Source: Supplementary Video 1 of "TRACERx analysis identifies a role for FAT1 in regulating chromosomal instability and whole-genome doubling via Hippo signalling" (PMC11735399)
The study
The authors ask how genes altered in human non-small-cell lung cancer, in particular FAT1, affect DNA repair, chromosome stability and genome doubling. They deplete genes in cultured human cells and follow single cells by live imaging.

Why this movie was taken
It is the control example of the tracking experiment. hTERT RPE-1 cells (immortalised human retinal pigment epithelial cells, not a cancer line) carrying H2B-mTurquoise and the FUCCI cell cycle reporter were transfected with control siRNA for 72 h before imaging; no damaging drug was added. Single panel, widefield: phase contrast (grey) overlaid with fluorescence. Blue is H2B (chromatin, all nuclei); red is CDT1 (FUCCI marker, high in G1); green is geminin (FUCCI marker, high in S/G2/M). With the blue overlay, nuclei can look magenta or cyan. One frame every 20 min, 168 frames, about 56 h in total; no clock printed. Scale bar 50 µm. The authors tracked cells by hand.

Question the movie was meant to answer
In control cells without added damage, how do individual cells progress through the cell cycle, and what is the outcome of each mitosis?

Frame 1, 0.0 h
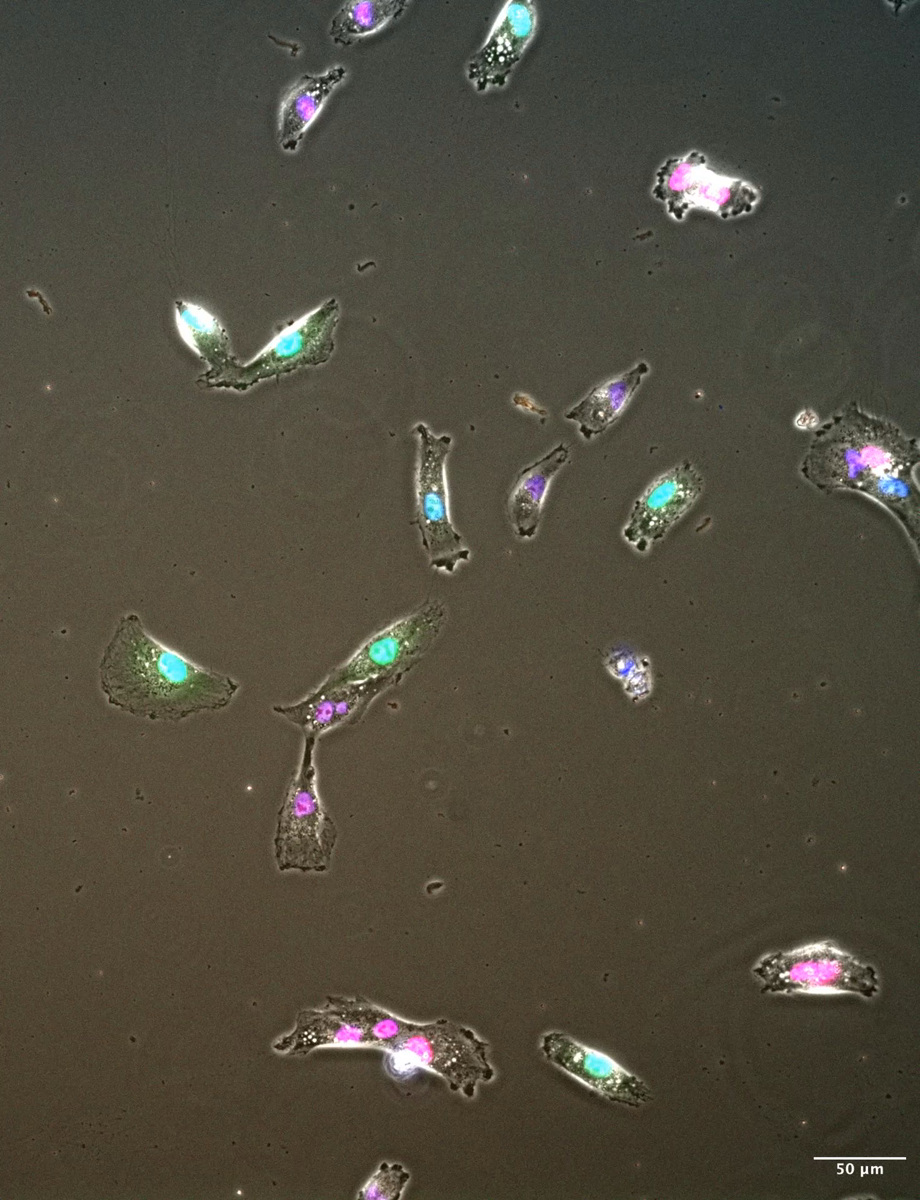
These are RPE-1 cells, non-cancerous epithelial cells with room to spread and migrate, cycling without imposed synchrony. H2B marks chromatin, and the FUCCI pair reads out two ubiquitin ligase programmes. In G1, APC/C-Cdh1 destroys geminin while the CDT1 reporter accumulates. Around S-phase entry CDT1 is degraded and geminin, no longer targeted, builds up until APC/C removes it again as mitosis ends. In the cell, these two proteins help restrict replication licensing to once per cycle. The movie asks whether each control cell, without added damage, completes this sequence and divides its chromatin into two viable daughters.

The population is now clearly asynchronous: roughly half the nuclei carry CDT1, and many of the others carry geminin, placing them in S or G2. I see no unmistakable metaphase or anaphase figure. Two small neighbouring cells with matching, weak CDT1 are probably recent sisters early in G1, when the reporter is still accumulating. The baseline is not flawless: several strongly CDT1-positive cells seem to contain paired or lobed nuclei, suggesting earlier failed division, although overlapping cells could look the same. A shrunken, fragmented body with H2B signal is probably a dead cell, whose cause of death predates the movie.

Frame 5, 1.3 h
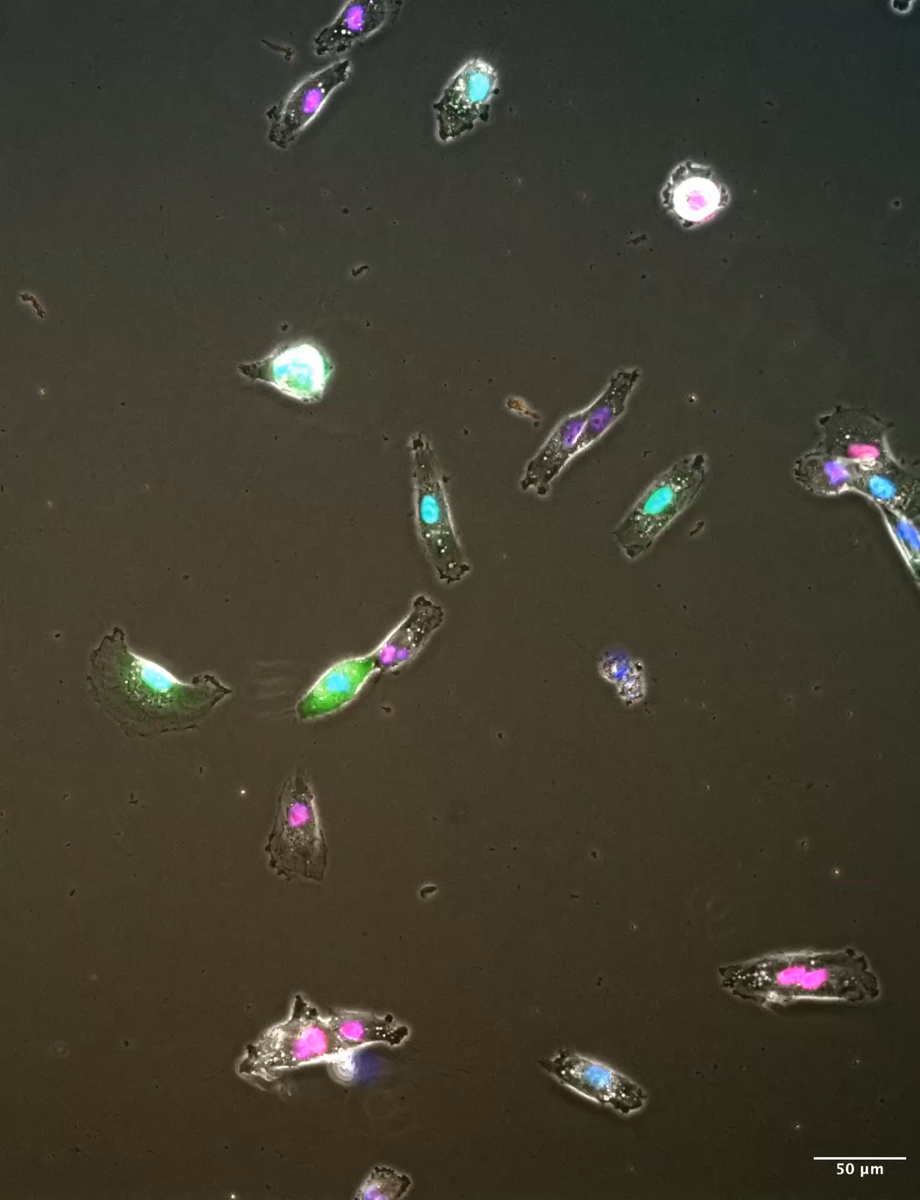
The geminin-positive fraction is now delivering its first likely mitotic entry. Beside the CDT1-positive cell that has just crawled past it, one cell has pulled in its edges, and geminin, concentrated in its nucleus an hour ago, now fills the cell. The nuclear envelope has probably broken down, releasing nuclear protein into the cytoplasm as Cdk1 activity rises; chromosome alignment is not resolvable yet.

The two linked geminin-positive bodies have drawn together and contracted as one unit with both chromatin masses inside. Two touching cells that pull in together, or one binucleate cell, could both look like this. Their geminin still lies mainly over the chromatin, so a mitotic entry is not shown.

Rounding alone does not mean mitosis. A CDT1-positive cell with paired nuclei also rounds, yet lacks geminin, so G1 contraction or stress fits better. Another elongates with its paired nuclei close together, as either a binucleate cell or two overlapping cells would. The probable early-G1 sisters have migrated into contact.

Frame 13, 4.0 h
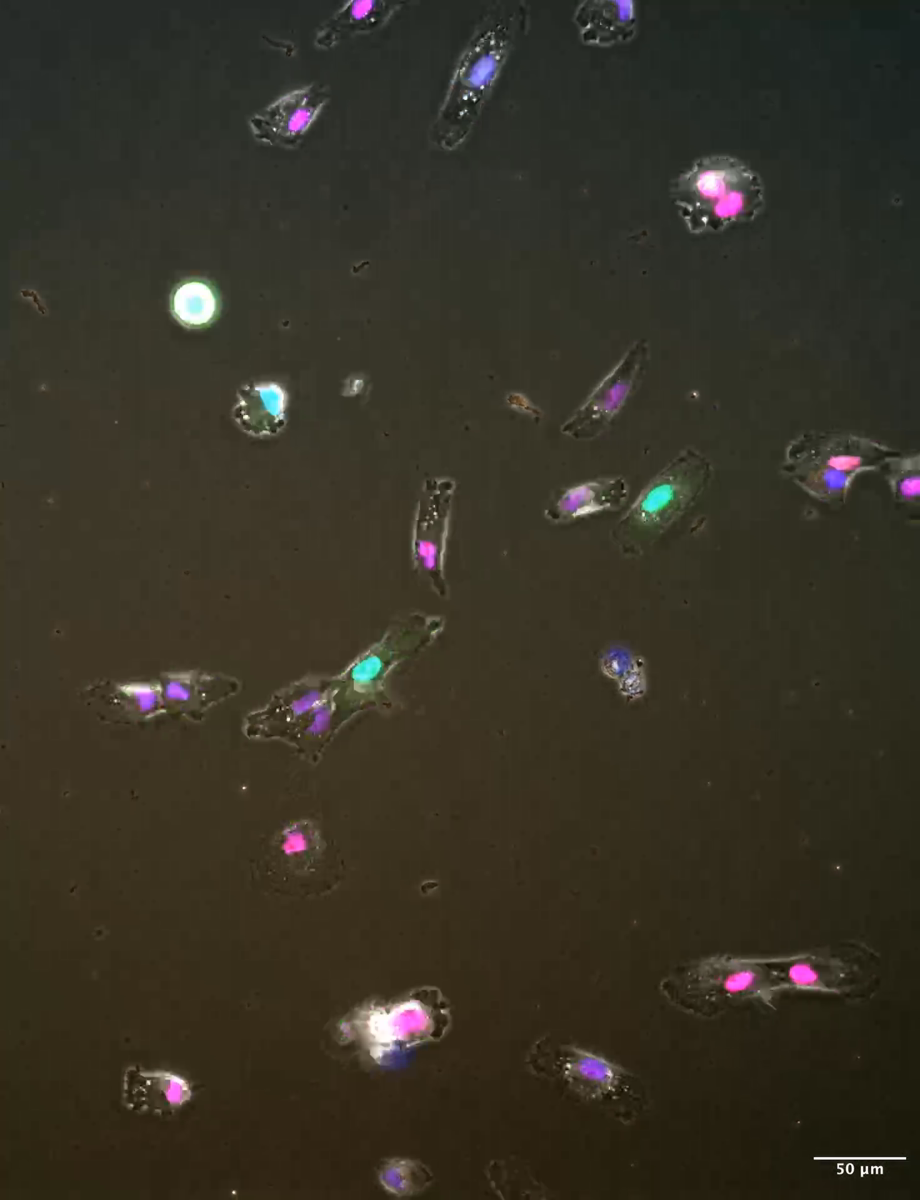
Two mitoses now run to completion, each giving two daughters. The cell filled with geminin rounds and within about 40 minutes has become two spreading cells with almost no geminin. The crescent-shaped cell rounds later and divides by 4.0 h; its daughters lose their residual geminin while CDT1 begins to appear. This fast loss fits APC/C degrading geminin once the spindle checkpoint is satisfied, which resets the daughters to G1. The linked geminin-positive bodies re-spread, draw apart on a thinning tether and separate without dividing, so they are two cells, probably late-separating sisters. One has now rounded into likely mitosis; the other remains in S/G2.

Two isolated flat cells take a different route. Both start clearly geminin-positive; in one the signal has largely gone by 3.3 h, in the other it has halved by 4.0 h, while a nearby S/G2 cell brightens. Each keeps one nucleus and never rounds. In RPE-1 cells damaged in G2, p53-p21 signalling empties geminin over more than 4 h, against 30 min in normal mitosis (PMC12316910), so withdrawal from G2 fits best; its cause here is not reported.

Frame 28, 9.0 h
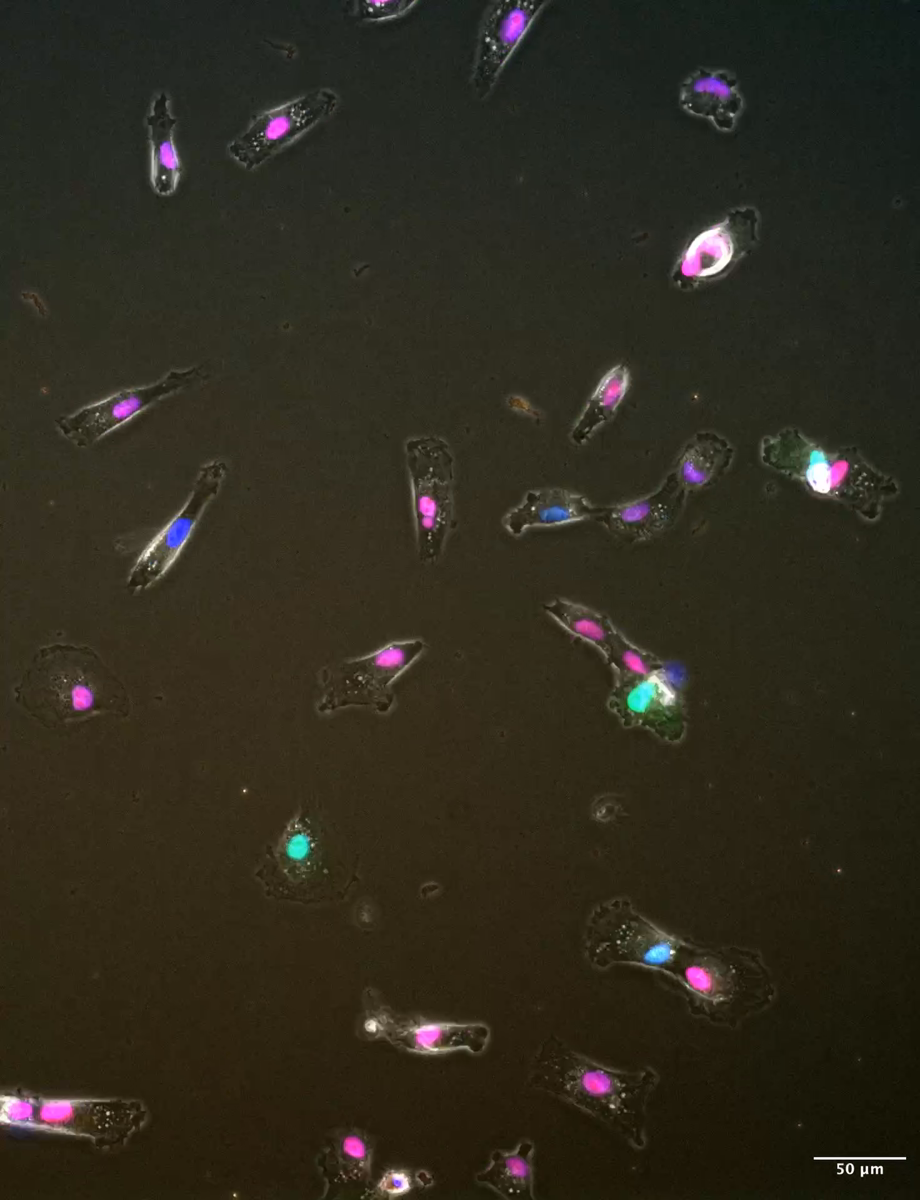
The G1-to-S switch now plays out in an isolated, flattened cell: CDT1 is strong at 5.3 h, gone by 5.7 h, then geminin rises steadily to 9.0 h. The abrupt CDT1 loss fits S-phase-coupled proteolysis, while geminin must be synthesised once APC/C-Cdh1 is off. Commitment is separate even between relatives: of the two probable early-G1 sisters, one loses its CDT1 from about 6.3 h while the other keeps it, and one of two neighbouring G1 cells at the lower right switches near 8.3 h.

Two more mitoses each give two daughters. The rounded cell has divided by 4.7 h, and its daughters crawl apart with CDT1 already returning; a second geminin-positive cell divides between 6.0 and 6.3 h.

Three cells instead reach a G1-like state undivided. The rounded cell's former partner contracts, loses geminin between 4.3 and 5.0 h and keeps one nucleus with little CDT1, so exit from G2 or a failed mitosis are both possible. The two flat cells that were losing geminin are now free of it and gain CDT1 steadily, each with one nucleus. All three may be 4N, though DNA content is not measured here.

Another geminin-positive cell migrates onto the dead body and drags or engulfs it.

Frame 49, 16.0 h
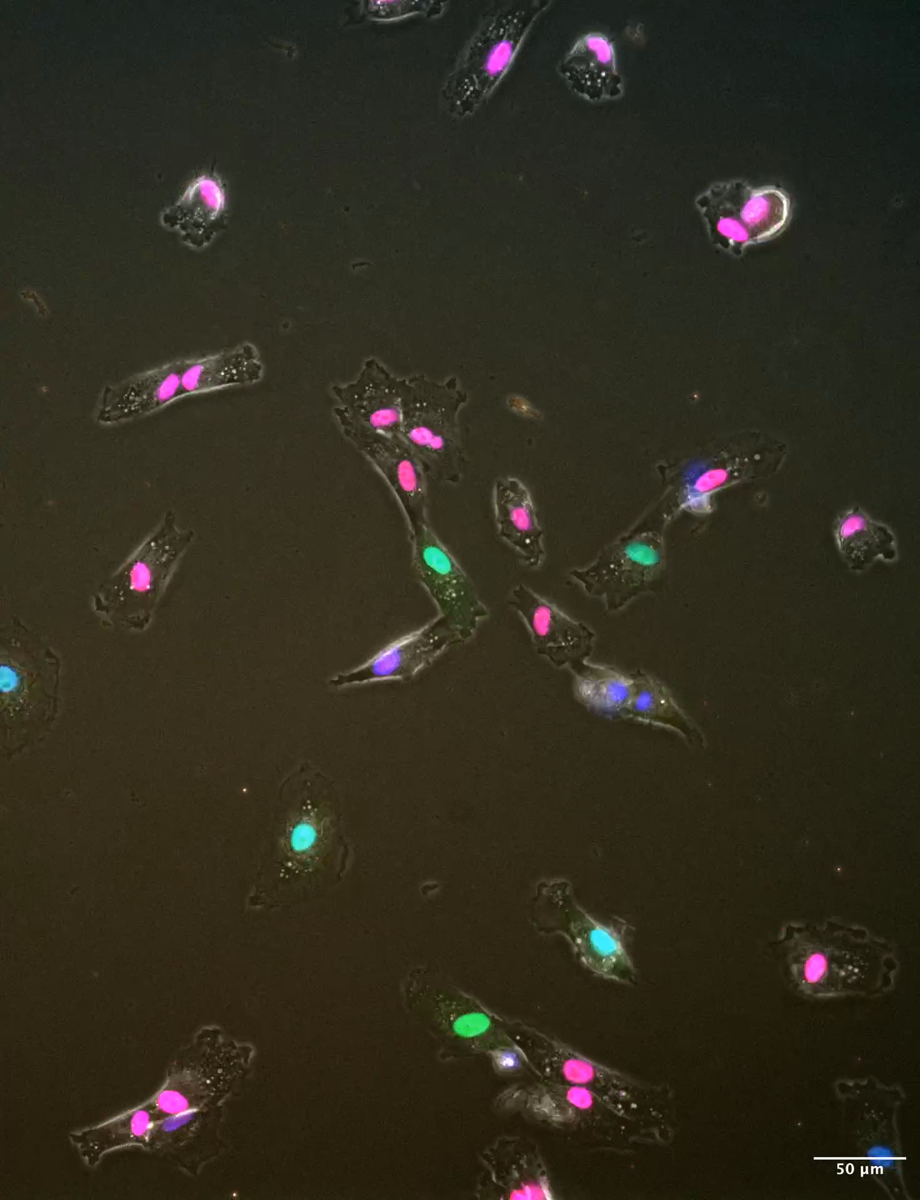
The population is now mostly in interphase, with many CDT1-positive cells still in G1 while committed cells build up geminin. Of the two neighbours whose fates split earlier, one fills with geminin over several hours, while the other keeps CDT1 to 16.0 h. The early-G1 sister that lost CDT1 is geminin-positive by 11.3 h while its sibling is still CDT1-positive, and a flattened cell at the edge drops CDT1 between 15.0 and 15.7 h. The isolated cell that entered S near 5.7 h remains geminin-positive and undivided over 10 h later, a long S/G2.

Two mitoses complete. Near the field edge a geminin-positive cell rounds by 13.7 h and by 14.0 h has left two geminin-free nuclei, which slip among CDT1-positive neighbours. The cell dragging a dead body fills with geminin at 15.3 h, is round at 15.7 h and has two small matching nuclei at 16.0 h, beside the diffuse chromatin of the corpse.

A second bright corpse stays attached to one CDT1-positive cell while a geminin-positive neighbour brushes past. In the paired-nucleus cell, one CDT1-positive nucleus lies within a rounded body and the other is pushed against it, favouring a cell-in-cell pair over a binucleate cell.

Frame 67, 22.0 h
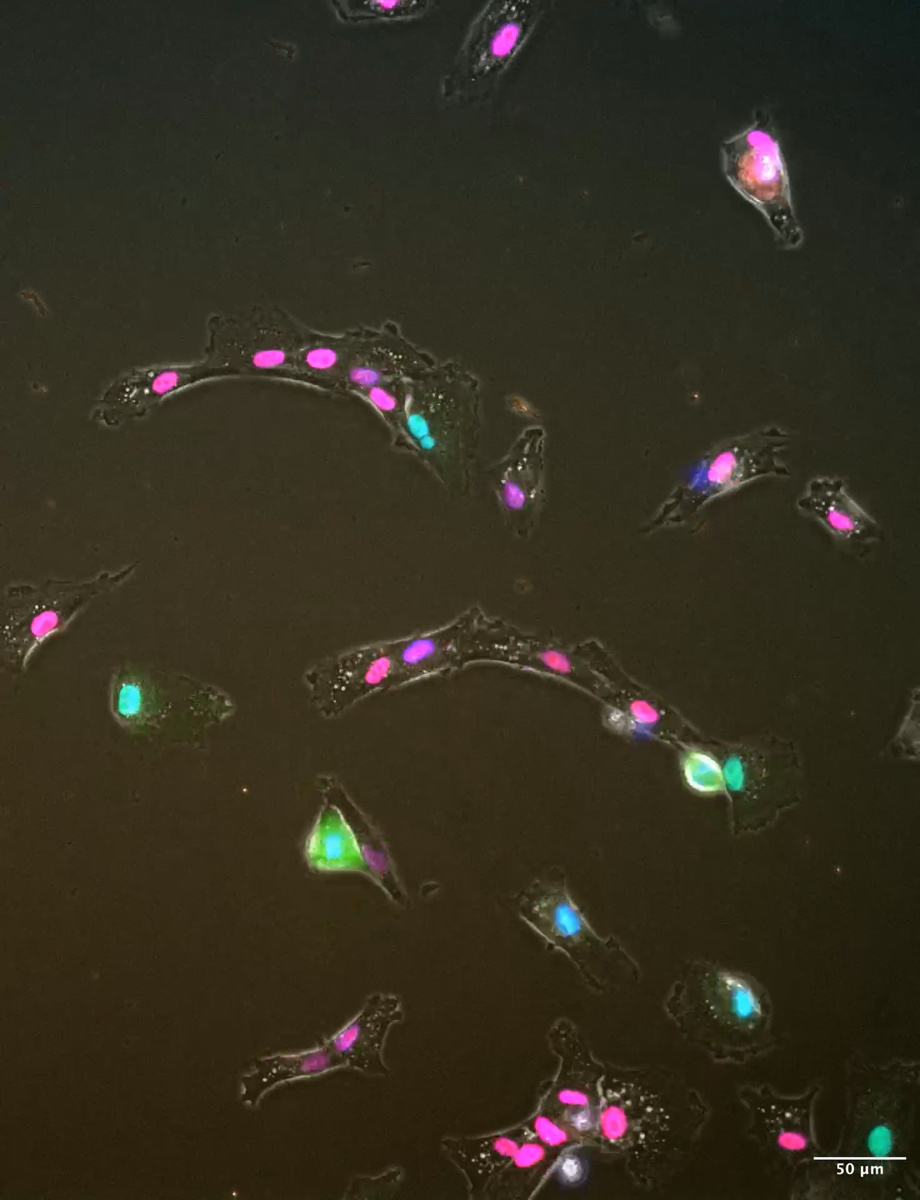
Mitotic exit, S-phase entry and new mitotic entry now run side by side. The two daughters of the corpse-bearing cell crawl away from its debris as CDT1 returns. A strongly geminin-positive cell fills with geminin at 17.3 h and has two nuclei at 17.7 h; its daughters also regain CDT1 over several hours.

A cell with a lobed or budded nucleus loses CDT1 by 17.0 h and then accumulates geminin. The nuclear defect, perhaps from an earlier faulty mitosis, has not kept it from S phase. Another G1 cell loses CDT1 between 18.3 and 18.7 h.

At 22.0 h two long-term geminin-positive cells contract as geminin fills them, probably after nuclear envelope breakdown. One touches a geminin-positive neighbour that stays flat, so contact does not synchronise entry. The isolated one lost CDT1 near 5.7 h, so its S and G2 have taken about 16 h.

In the paired-nucleus cell, both nuclei persist: one lies flattened against a large rounded body whose interior turns diffusely positive in the CDT1 channel, while H2B remains inside it. A crescent-shaped outer nucleus around an inner cell is typical of entosis in other work (PMC7563411), so an internalised neighbour is likely, though it is not proven here.

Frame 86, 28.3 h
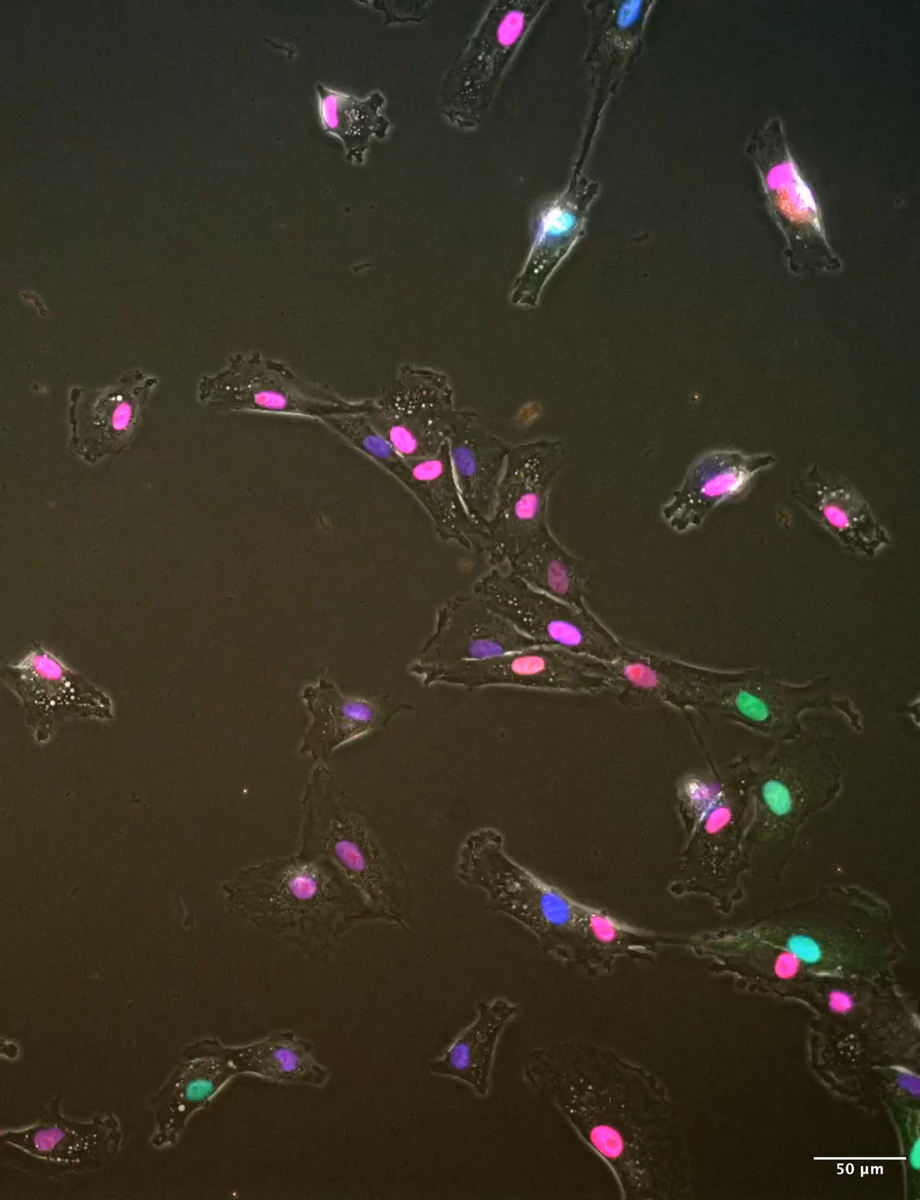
Five cells finish mitosis here, each leaving two H2B-positive nuclei. The two contracted cells have divided by 23.0 h, while the flat geminin-positive neighbour of one stays in S/G2. The lobed-nucleus cell is round at 26.3 h and separating at 26.7 h, so its defect blocked neither S phase nor division, although segregation accuracy is not resolved. Two more cells divide around 26.3 h; in one, geminin is already gone while two chromatin masses lie inside a rounded cell, consistent with APC/C activity at anaphase.

The daughters born at 17.7 h can probably be followed to S phase. The one beside the isolated mitotic cell loses CDT1 by 23.0 h, joins the chain and builds up geminin; its likely sister near the lower edge loses CDT1 between 25.3 and 25.7 h. G1 therefore lasted about 5 and 8 h, so even sisters commit separately.

One outcome differs: the flat cell that entered S near 8.7 h loses geminin gradually until 25.3 h, never rounds and keeps one large nucleus with almost no CDT1. After some 16 h in S/G2 this fits withdrawal from G2; a brief failed mitosis is less likely.

